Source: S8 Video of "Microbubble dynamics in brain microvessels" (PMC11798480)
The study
The authors perfuse juvenile Wistar rats (postnatal day 5-15), shortly after death, with a concentrated mix of SonoVue microbubbles and a blue dye (Evans Blue or Blue India Ink; which one was used here is not stated). They cut live 250 µm cortical slices and film the bubbles inside small vessels while applying ultrasound pulses like those used to open the blood-brain barrier.

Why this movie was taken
It is one of the recordings covering a whole long pulse. Two microbubbles lie in a dye-filled microvessel in a slice. The pulse has a 1 MHz centre frequency, 0.4 MPa peak-negative pressure and 10 ms length. Single greyscale transmitted-light view, 40x water-dipping lens, 5,581 frames per second (about 0.18 ms apart). The printed clock runs from -3.3 to 23.4 ms; zero is probably pulse onset, but this is not stated. At 0.16 µm per pixel the field is about 97 by 64 µm and the unlabelled scale bar about 10 µm. The ultrasound direction is not stated for this movie.

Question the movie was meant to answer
How do the microbubbles, the dye in the vessel and the surrounding tissue behave before, during and after the pulse?

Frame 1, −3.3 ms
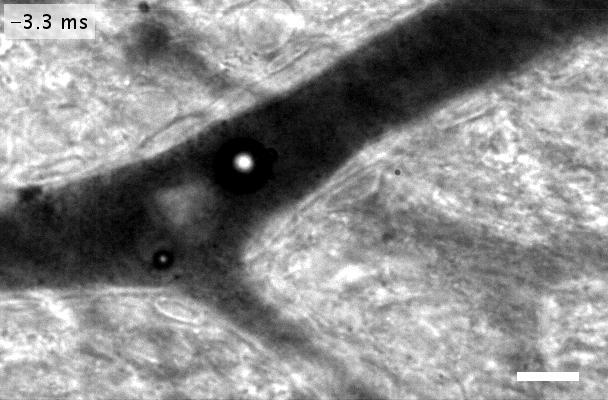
A microvessel forks within a live slice of juvenile rat cortex, its lumen filled with blue dye that absorbs the light and so marks where the vessel's contents are. The main vessel is roughly 14 µm wide, broadening to about 17 µm near the fork, and a branch about half as wide leaves there. In life, endothelial cells sealed by tight junctions, with pericytes and astrocyte endfeet around them, keep blood solutes out of the neuropil. The slender, lens-shaped profiles along the wall are probably endothelial or mural cell nuclei. Because the animal was dead at perfusion, no blood flow drives the contents.

Two gas microbubbles, lipid-shelled SF6 in SonoVue, lie in the lumen: one about 9-10 µm across, filling just over half the vessel's width, and one about 3.3 µm near the opposite wall at the fork. A tiny bump on the larger one, about 1.5 µm across, may be a third bubble. The pale patch between them excludes dye and may be a blood cell; a much fainter pale oval adjoins the small bubble.

The pulse will make the compressible gas swell and shrink about once per microsecond, probing whether bubbles pull on the wall, move, fuse or push dye out. Each frame interval spans nearly 180 cycles, so only net effects will be readable. For now both bubbles are round, and the dye keeps a clear border along most of the wall, with no obvious leak.

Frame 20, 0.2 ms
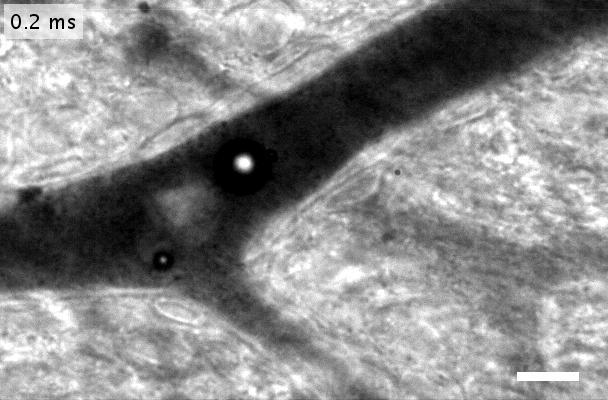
Until now the vessel's contents sit still. Both microbubbles stay round, keep their size and hold their places, and the dye-excluding patch stays beside the larger one. With no blood flow to carry them and no visible dissolution or fusion over about 3 ms, this is the baseline against which any later movement can be judged.

Nothing at 0.2 ms shows that ultrasound has yet acted on the bubbles. If zero on the clock is pulse onset, up to about 200 oscillations could have passed, but the larger bubble's rim is as sharp and its disc as wide as before, so the sound may not have reached this vessel yet. The tissue is just as quiet: over the whole baseline it drifts by only about 0.1 µm, all of it together and gradually, which is probably slow sway of the slice. The wall nuclei and neuropil keep the same texture and sharpness, and the parenchyma next to the larger bubble has not moved relative to tissue further away. The tiny bump on the larger bubble remains, still possibly a third bubble. The vessel wall is not drawn in or pushed out, and dye remains within the lumen, with no detectable leak.

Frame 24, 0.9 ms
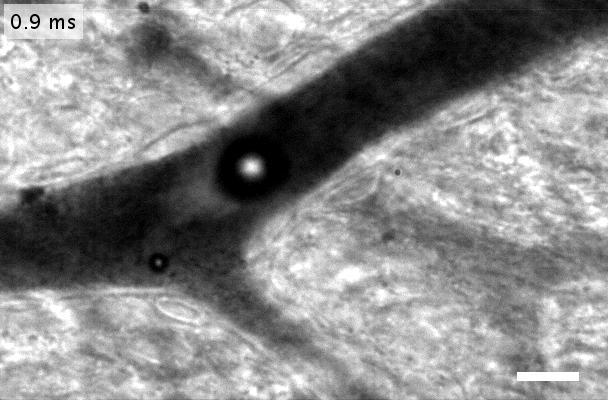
The pulse is now driving the larger microbubble, and the wall around it is being drawn inward. Its dark disc widens abruptly, from about 10 to 11.3 µm, between 0.2 and 0.4 ms, then stays near that size with a softer rim. This is probably the blurred envelope of many fast oscillations, perhaps with some defocus. The tiny bump disappears from view at the same step, through blur, being hidden or fusing; so small a bubble could not supply the apparent growth.

In that same interval the surrounding tissue starts to converge on the larger bubble. By 0.9 ms parenchyma 12-20 µm from it has moved inward by about 0.35 µm and the nearest wall by roughly 0.7 µm, from both sides, and the lumen beside it narrows by about 1.3 µm. The driven bubble is probably pulling on the wall. Local invagination within the first millisecond is also described in chick membrane vessels (PMC10945333).

The larger bubble lurches about 1.8 µm along the vessel away from the fork by 0.6 ms, then slips partly back, while the small one moves just under 1 µm the other way. The dye-excluding patch holds its form until 0.6 ms, then stretches toward the larger bubble and fades against its flank by 0.9 ms, probably deformed by streaming. Dye shows no clear leak.

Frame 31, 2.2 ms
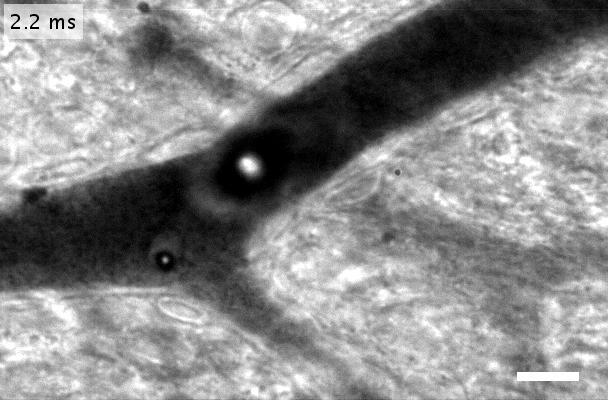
The larger microbubble keeps stirring the fluid around it while staying almost in place. The dye-excluding material is not dispersed: it gathers by 1.1-1.4 ms into a crescent hugging the bubble's fork-facing flank, then shifts around its lower side, while darker dye fills the space it left. Steady microstreaming, the slow net flow left by rapid oscillation, is a likely cause. The bubble's disc and bright centre also become less circular, the disc drawn out along the vessel, suggesting non-spherical oscillation or squeezing by its surroundings, though single cycles are unresolved.

The inward pull on the wall is held and grows slightly. The nearest wall now lies about 1 µm closer to the bubble than at rest, tissue 12-20 µm away about 0.4 µm, and the lumen beside the bubble is about 2 µm narrower. After the sharp onset this is close to a plateau, as expected for soft tissue under a steady load.

The small microbubble reverses its earlier drift, moving about 1 µm toward the branch and slightly nearer the larger one. Streaming or weak bubble-bubble attraction could do this. The pale oval beside it, barely visible before the pulse, sharpens from 1.4 ms and measures about 5 µm, possibly a blood cell moving into focus. Dye stays inside.

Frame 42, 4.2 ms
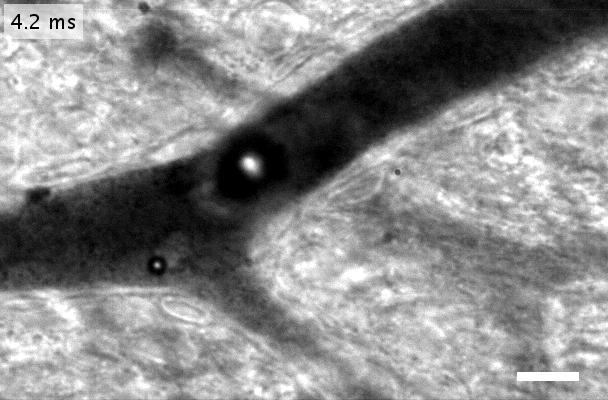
The larger microbubble still stirs the vessel's contents without travelling: its centre moves only about 0.2 µm in 2 ms, and its bright centre stays elongated, which fits continued non-spherical oscillation. The dye-excluding material keeps circulating against its fork-facing flank, with the crescent changing shape and then thinning into a broken hook by 4.2 ms. Such shearing suits microstreaming, and favours soft or dye-poor material over an intact cell.

The small microbubble turns again, drifting about 1.5 µm away from the larger one and toward the nearer wall, so its approach up to 2.2 ms was not the start of fusion. Outward streaming or radiation force could carry it. The pale oval stays behind on the fork side and loses its outline, by deforming or leaving focus.

The tissue moves in two ways. All of it, near the vessel and far from it on both sides, slides together by about 0.5 µm in the general direction of the main vessel, so this part is movement of the whole slice rather than strain. On top of it, the parenchyma around the larger bubble stays drawn inward, about 0.4 µm at 12-20 µm from the bubble, little more than at 2.2 ms. The pull is therefore local and sustained. Dye remains inside the lumen.

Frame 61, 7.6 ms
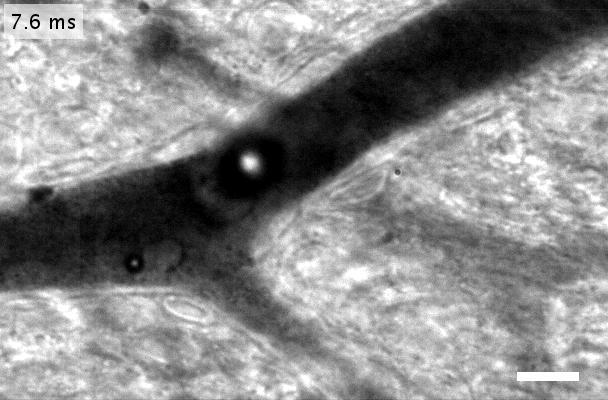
The larger microbubble keeps pumping the surrounding fluid while holding its place, and the smaller objects respond quite differently. The small microbubble is carried about 5 µm along the vessel by 6.5 ms, widening the gap between the bubbles from 22 to 25 µm, then drifts back roughly 1 µm. Recirculating microstreaming or a changing radiation force could explain the reversal, but it brings neither fusion nor sustained attraction.

The pale oval regains its outline by 4.7 ms, so its earlier fading was temporary. It lags behind the small bubble and then looks broader as the bubble returns, which favours a deformable body, probably a blood cell, turning or moving in depth. The dye-excluding material beside the larger bubble repeatedly forms arcs and clumps, ending fainter, perhaps through shearing and mixing with dye.

The whole slice slides on by another 0.4 µm, slowing by 7.6 ms, and the wall nucleus beside the small bubble simply goes with it. Beyond that shared movement, the tissue around the larger bubble creeps inward only slightly, from about 0.44 to 0.50 µm at 12-20 µm distance. Such slow creep under a steady pull fits viscoelastic tissue. Dye shows no visible leak.

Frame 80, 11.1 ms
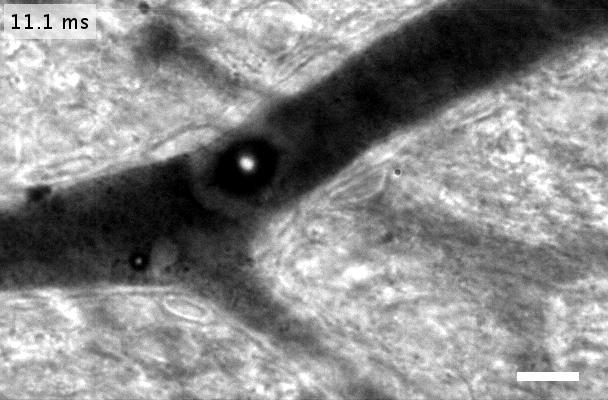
The larger microbubble is no longer being driven. Up to 10.4 ms its bright centre is broad and its rim blurred; by 10.6 ms the centre has shrunk and the rim is crisp. The widening that began between 0.2 and 0.4 ms has therefore lasted about 10 ms, the length of the pulse. The disc loses its extra width in a single step, supporting the idea that it was mostly an oscillation envelope rather than lasting gas uptake. The bubble's outline stays elongated along the narrowed vessel, perhaps squeezed or overlain by its surroundings.

The wall starts to let go. Tissue on the nearer side, 12-20 µm from the bubble, has eased outward by about 0.08 µm by 11.1 ms, but most of its 0.6 µm inward displacement remains. The whole slice, which had stopped sliding forward, begins to move back at the same moment.

The dye-excluding material, instead of mixing away, spreads into a broad collar around the fork-facing flank, reaching the wall, and changes little from 10.6 to 11.1 ms, as expected once streaming stops.

The small microbubble drifts nearly 1 µm back toward the fork. The pale oval beside it blurs at 8.2-8.7 ms, then returns narrower and almost touching it, consistent with a deformable cell turning. No rupture or dye leak is visible.

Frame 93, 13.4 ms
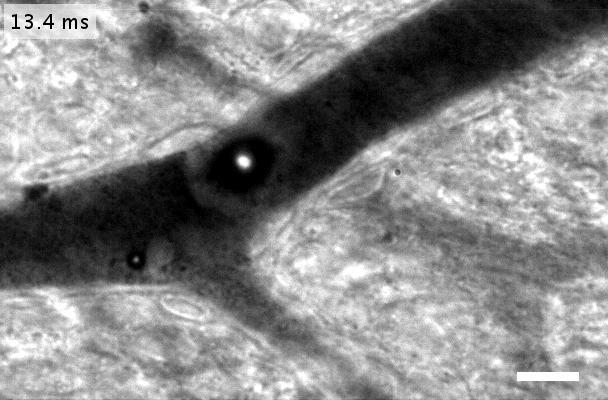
With the drive off, the slice swings back and carries the vessel's contents with it, while the wall beside the larger bubble relaxes only a little. The wall nuclei, the fork's apex and tissue far from the vessel all shift by about 0.4 µm, reversing part of the slide made during the pulse. Because distant parenchyma moves as much as the vessel, this is mostly movement of the whole slice, not local recoil.

The local part is smaller. Tissue 12-20 µm from the larger bubble eases outward by less than 0.1 µm, leaving about 0.4 µm of inward displacement, and the lumen beside the bubble widens by about 0.3 µm while staying well short of its resting width. That slow, incomplete release fits viscoelastic tissue, or material still holding the wall in.

Both microbubbles move with the tissue, the larger by about 0.6 µm and the small one by about 0.45 µm, with the pale oval alongside it. This looks like riding with wall and fluid, rather than attraction or streaming. The dye-excluding collar keeps its form, which further supports the end of stirring. Neither bubble visibly shrinks or fuses, and dye stays within the lumen, so no gross leak has followed the pulse.

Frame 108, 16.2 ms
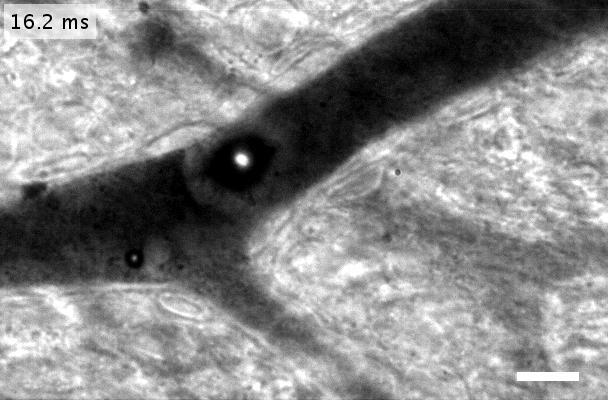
The slice is still swinging back, but more slowly, and its return along the vessel comes to rest by about 16 ms. The wall nucleus below the fork, the dark wall spot and distant parenchyma all shift by about 0.3-0.4 µm over 2.8 ms, and both microbubbles go with them by about 0.4 µm. This is again shared movement, with the contents riding in the vessel.

Around the larger bubble the tissue has practically stopped relaxing: parenchyma 12-20 µm away still lies about 0.4 µm nearer the bubble than before the pulse, as it did at 13.4 ms. The wall therefore stays drawn in, several milliseconds after the drive ended.

The larger microbubble keeps its size, but its dark outline stays elongated along the vessel, with a blunt point on the fork-facing side and another emerging on the side away from the fork. Surface tension should round a free bubble almost at once, so the points are more likely attached shell, cell material or a small adhering bubble than lasting gas deformation. The dye-excluding collar persists without stirring. The pale oval stays beside the small bubble but loses contrast, probably leaving focus. No dye leak is visible.

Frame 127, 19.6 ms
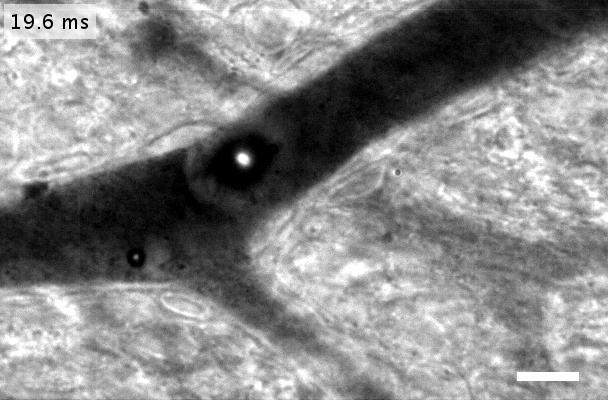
The slice has reversed direction: instead of continuing back, the tissue now moves forward again along the main vessel, by about 0.3 µm since 16.2 ms. Wall nuclei, wall spot and distant parenchyma all take part, and both microbubbles follow by about 0.2-0.3 µm. A simple viscoelastic return would not turn round in this way, so swaying or ringing of the whole slice is the better reading.

Relative to that shared movement, the tissue around the larger bubble is still. It remains about 0.4 µm nearer the bubble at 12-20 µm distance, and the lumen beside the bubble stays about 1.5 µm narrower than at rest.

The vessel's contents are otherwise quiet. The bubbles neither approach nor visibly shrink, so gas loss is negligible on this timescale. The dye-excluding collar and the faint pale oval keep their places. The larger bubble's point away from the fork has turned into a small rounded knob, in the place where the tiny bump sat before the pulse. A third bubble about 1.5 µm across, hidden until now and coming back into view, is the likely reading, though attached material remains possible. The dye border stays intact, with no visible leak.

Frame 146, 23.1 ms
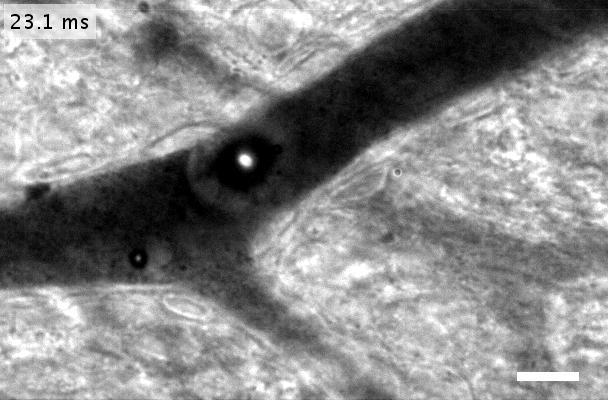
The slice keeps moving forward along the main vessel, by about 0.45 µm in 3.5 ms, and is almost back where it was when the pulse ended. Wall nuclei, the dark wall spot, the fork's apex, distant tissue and both microbubbles all make this step together. Because every part shares it, the movement says little about the vessel wall itself.

The strain around the larger bubble is what has lasted. Parenchyma 12-20 µm away is still about 0.4 µm nearer the bubble than before the pulse, and the lumen beside it is about 1.5 µm narrower. Either the tissue relaxes much more slowly than the recording, or the bubble, the collar or lost fluid keeps the wall drawn in.

The collar's smooth outer edge could mark a deformed cell draped around the larger bubble, although a dye-poor pocket remains possible. The knob on that bubble is now a distinct dark ring with a paler centre, as the tiny bump was before the pulse, so it is probably the same third bubble, which then neither fused nor dissolved. Both main bubbles keep their size and stay apart. The dye border remains intact; slower or molecular-scale leakage cannot be excluded.

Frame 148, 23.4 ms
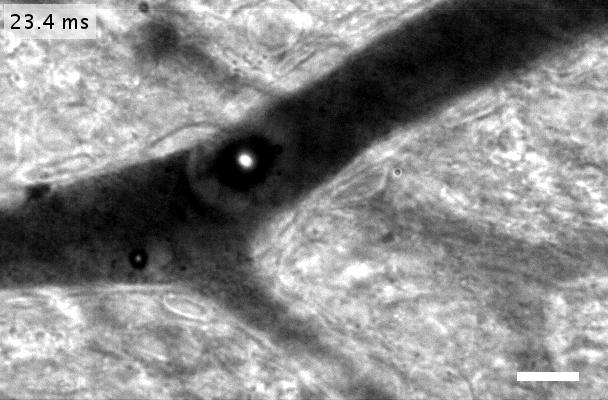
The vessel and its contents do not visibly change over these last 0.3 ms. The slice advances by only a few hundredths of a micrometre, in keeping with its slow forward sway, and nothing in the lumen moves relative to the wall. The recording therefore ends with the slice still drifting, about 1.3 µm from where it started, so its shared movement has not been followed to rest.

Both microbubbles are intact and separate, the larger one still carrying its small knob, probably a third bubble, and its dye-excluding collar, and the pale oval lies beside the smaller one. Tissue around the larger bubble is still drawn inward by about 0.4 µm at 12-20 µm distance, roughly four fifths of the displacement reached during the pulse. The pulse has therefore rearranged the vessel's contents and left the wall beside the larger bubble pulled in for at least 13 ms, without visibly rupturing it. Dye remains inside the lumen, but barrier opening too slight or too slow to darken the neuropil within milliseconds would be missed.

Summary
In a dye-filled vessel of dead rat cortex, a driven microbubble stirred the lumen and drew the vessel wall toward itself. Everything was still until 0.2 ms. By 0.4 ms the larger bubble's disc had widened from about 10 to 11.3 µm, probably an envelope of unresolved oscillations, and the tissue around it began to converge on it. By 2.2 ms the nearest wall lay about 1 µm further in, the lumen beside the bubble had narrowed from roughly 17 to 15 µm, and microstreaming had probably wrapped the dye-excluding patch around its flank. The small bubble was carried back and forth and ended about 4 µm further along the vessel, so separation grew from 20 to 23 µm. Between 10.4 and 10.6 ms the disc snapped narrower and stirring ceased, about 10 ms after it began.

The wall relaxed only partly. At 23.4 ms tissue 12-20 µm from the bubble was still 0.4 µm nearer to it, out of about 0.5 µm at the end of the pulse. Separately, the whole slice slid about 1.3 µm during the pulse, swung back until about 16 ms, then moved forward again.

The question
The movie answers much of it. Bubbles: at rest before the pulse, driven and stirring from 0.4 to 10.4 ms, intact and separate afterwards. Dye: rearranged inside the lumen, with no gross leak or rupture. Tissue: drawn inward around the larger bubble within a millisecond, held during the pulse, and only partly released, on top of a shared sway that distant tissue shows equally. The sway follows a similar course in another recording of the study, made at 0.2 MPa, where the tissue does not converge on its bubble. Single cycles, movement in depth and slow or molecular-scale leakage remain unseen, so the movie does not show whether the barrier opened.

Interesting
1. The inward strain outlasted the pulse by at least 13 ms. In hydrogel channels a single bubble pushes the wall by micrometres and the gel rebounds when the pulse ends, sometimes incompletely (PMC7605868). Here the bubble may have moved in depth and stayed lodged, fluid may have left the narrowed segment, or tissue may relax slowly. Confidence is high for the displacement, low for the cause; fast volumetric imaging with labelled endothelium would test it.

2. The dye-excluding patch survived about 10 ms of shearing and became a smooth collar. It may be a soft cell, perhaps an erythrocyte, held against the bubble. Confidence is moderate for deformable material, low for a cell; membrane labelling or cell-free perfusion would decide.

3. A tiny bump on the larger bubble vanished when the drive began, and a ringed knob of similar size, about 1.5 µm, emerged in the same place from about 16 ms. It is probably a third bubble that was hidden, not fused. Confidence is moderate; imaging at several focal depths would settle it.

